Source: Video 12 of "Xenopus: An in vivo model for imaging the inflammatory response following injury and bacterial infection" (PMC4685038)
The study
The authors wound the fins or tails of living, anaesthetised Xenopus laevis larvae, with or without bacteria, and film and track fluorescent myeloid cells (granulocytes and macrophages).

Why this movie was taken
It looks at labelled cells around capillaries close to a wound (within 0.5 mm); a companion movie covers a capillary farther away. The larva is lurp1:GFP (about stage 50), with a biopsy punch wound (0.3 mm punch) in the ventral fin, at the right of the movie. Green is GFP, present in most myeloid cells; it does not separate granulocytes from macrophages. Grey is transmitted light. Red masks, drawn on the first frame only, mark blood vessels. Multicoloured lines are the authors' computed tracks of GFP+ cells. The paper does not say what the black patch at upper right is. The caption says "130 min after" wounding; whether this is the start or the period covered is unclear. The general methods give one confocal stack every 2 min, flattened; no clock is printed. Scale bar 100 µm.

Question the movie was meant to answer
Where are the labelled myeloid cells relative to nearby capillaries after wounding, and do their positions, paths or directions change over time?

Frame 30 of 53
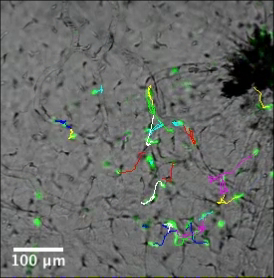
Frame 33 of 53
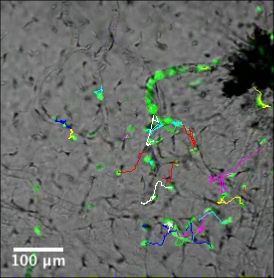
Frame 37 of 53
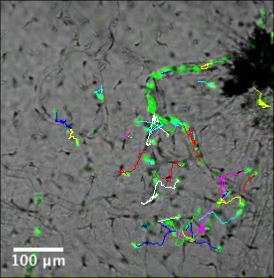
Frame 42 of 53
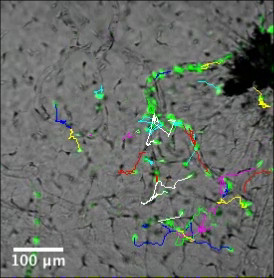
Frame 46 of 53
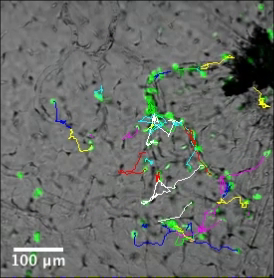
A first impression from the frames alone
A capillary fills with a single file of myeloid cells within about one frame and stays packed. At frame 30 this stretch holds one GFP+ body on the patch side and thin elongated cells in the limb. By frame 32 (frame 31 in the notes) a row of rounded GFP+ bodies about 100 µm long fills it. The file then loosens and repacks but is never flushed out. Crawling at a few µm per frame cannot produce this, so bulk blood movement followed by arrest is the likely cause. Leukocyte plugging of capillaries is known in other vertebrates. Here it would mean that cells near a wound can arrive as an episodic batch that blocks a vessel, rather than by steady one-by-one capture.

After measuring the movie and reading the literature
Wound-side capillary fills suddenly with white blood cells
In one wounded tadpole, one of six measured stretches of fin capillary filled between two movie frames with a row of white blood cells that stayed to the end, too fast for crawling, so blood probably carried them in, although blood flow itself was not imaged.

What cannot be answered comes first: flow was not imaged, no unwounded capillary was available, and this is one event in one larva. Wound dependence and blockage are untested.

The event itself is clear. The capillary from the black patch round a bend to a branch carries few labelled cells for 30 frames. Between frames 30 and 31, GFP-occupied length along 220 µm rises from 75 to 169 µm and area from 210 to 655 px, then stays high to the end. The gain is 83-99 µm at three thresholds. The other five traced segments in the movie never gain more than 37 µm in a frame, and no 220 µm window of the far capillary in Video 11 gains more than 50 µm. The resulting row is about 170-190 µm, longer than first noted.

Drift and brightness do not explain it. Interstitial displacement at this step is the movie's largest, 6.1 µm, but close to other steps on a three-frame rhythm (5.9 next), so timing is one to three frames and a modest gap remains possible. Frame time is either about 40 s, by the companion clock, or 2 min, by Methods.

Crawling of a few µm per frame cannot occupy this length. At 31 the bodies are smeared and the bend empty; at 32 they are discrete, the bend is filled and area is unchanged. Delivery by flow is the best inference.

Two results limit it. Dark objects in or on the vessel stayed in place across the step. And the two one-frame spots on another loop, which I first took as a wider surge, are weak evidence: such spots occur in 15 frames in the left half of this movie, and up to 5 per frame on the Video 11 vessel without filling.

Why the cells stayed is open. Some then moved toward the patch at about 5 µm per frame, so this is not a fixed plug. Adhesion or jamming is possible. So is faltering circulation under anaesthesia; Video 2 shows surges of GFP+ cells without a punch. So is a dead end: punches cut capillaries and this one heads to the wound edge.

The paper reports intravascular cells, rolling, accumulation and extravasation, and plots direction and speed, not this filling, in the parts read. Nearest known are neutrophil trains in mouse lung capillaries and crawling neutrophils in occluded skin capillaries. What remains new is single-step filling of an amphibian fin capillary, seen once. High-speed imaging with plasma dye in wounded and unwounded larvae would decide.

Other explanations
Rivals for delivery
1. Active crawling: under 5%. Against: speed.
2. Focus or depth change: about 5%. Against: z-projection, small drift, five other segments do not jump.
3. Missing time, splice or compression: about 10%. For: displacement at 30-31 is the movie maximum and there is a three-frame rhythm. Against: only slightly above other frames on that rhythm.
4. Progressive chemoattractant 'train' as in mouse lung: about 5%. Against: sudden filling.
Rivals for retention (given delivery)
5. Circulation faltering under tricaine and methylcellulose, stranding ordinary cells: about 30%. For: mounting; Video 2 surges without a punch. Against: other segments did not fill.
6. A severed, dead-end vessel trapping cells: about 25%. For: the paper says punches cut vessels, Fig. 4F draws capillaries ending near the hole, and in Fig. 7B this capillary heads to the wound edge. Against: its end is hidden by the patch, so untested.

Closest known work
Nearest: PMC12077900 (opened): mouse lung after kidney injury; neutrophils line up as 'trains' in capillaries and impede flow. Same: a row of myeloid cells in capillaries after injury. Differs: lung, remote injury, monocyte-associated assembly.
PMC4192594 (opened): neutrophils crawl in skin capillaries around S. aureus beads, about 35-40% of capillaries occluded; almost none with sterile beads. Differs: infection, mouse, no batch arrival.
PMC7303150 (opened): neutrophils transiently stall brain capillaries in an Alzheimer's mouse model.
PMC13681361 (opened): review of leukocyte plugging after brain trauma.
Left as new: only the abrupt, single-step filling of an amphibian fin capillary near a sterile wound, n = 1. Searches returned no title or opening describing it; older amphibian intravital work could not be searched.

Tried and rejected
Rejected: drift, brightness, compression refresh; threshold dependence; a general GFP jump (area outside the segment rose only from 1204 to 1415 px). Weakened, not kept as support: my first claim of a multi-vessel surge, since one-frame on-vessel spots are common in both movies. No displacement of dark objects was detected, but green overlay and compression distort transmitted light in the vessel after 31. Video 14: no comparable filling in eight sampled frames.

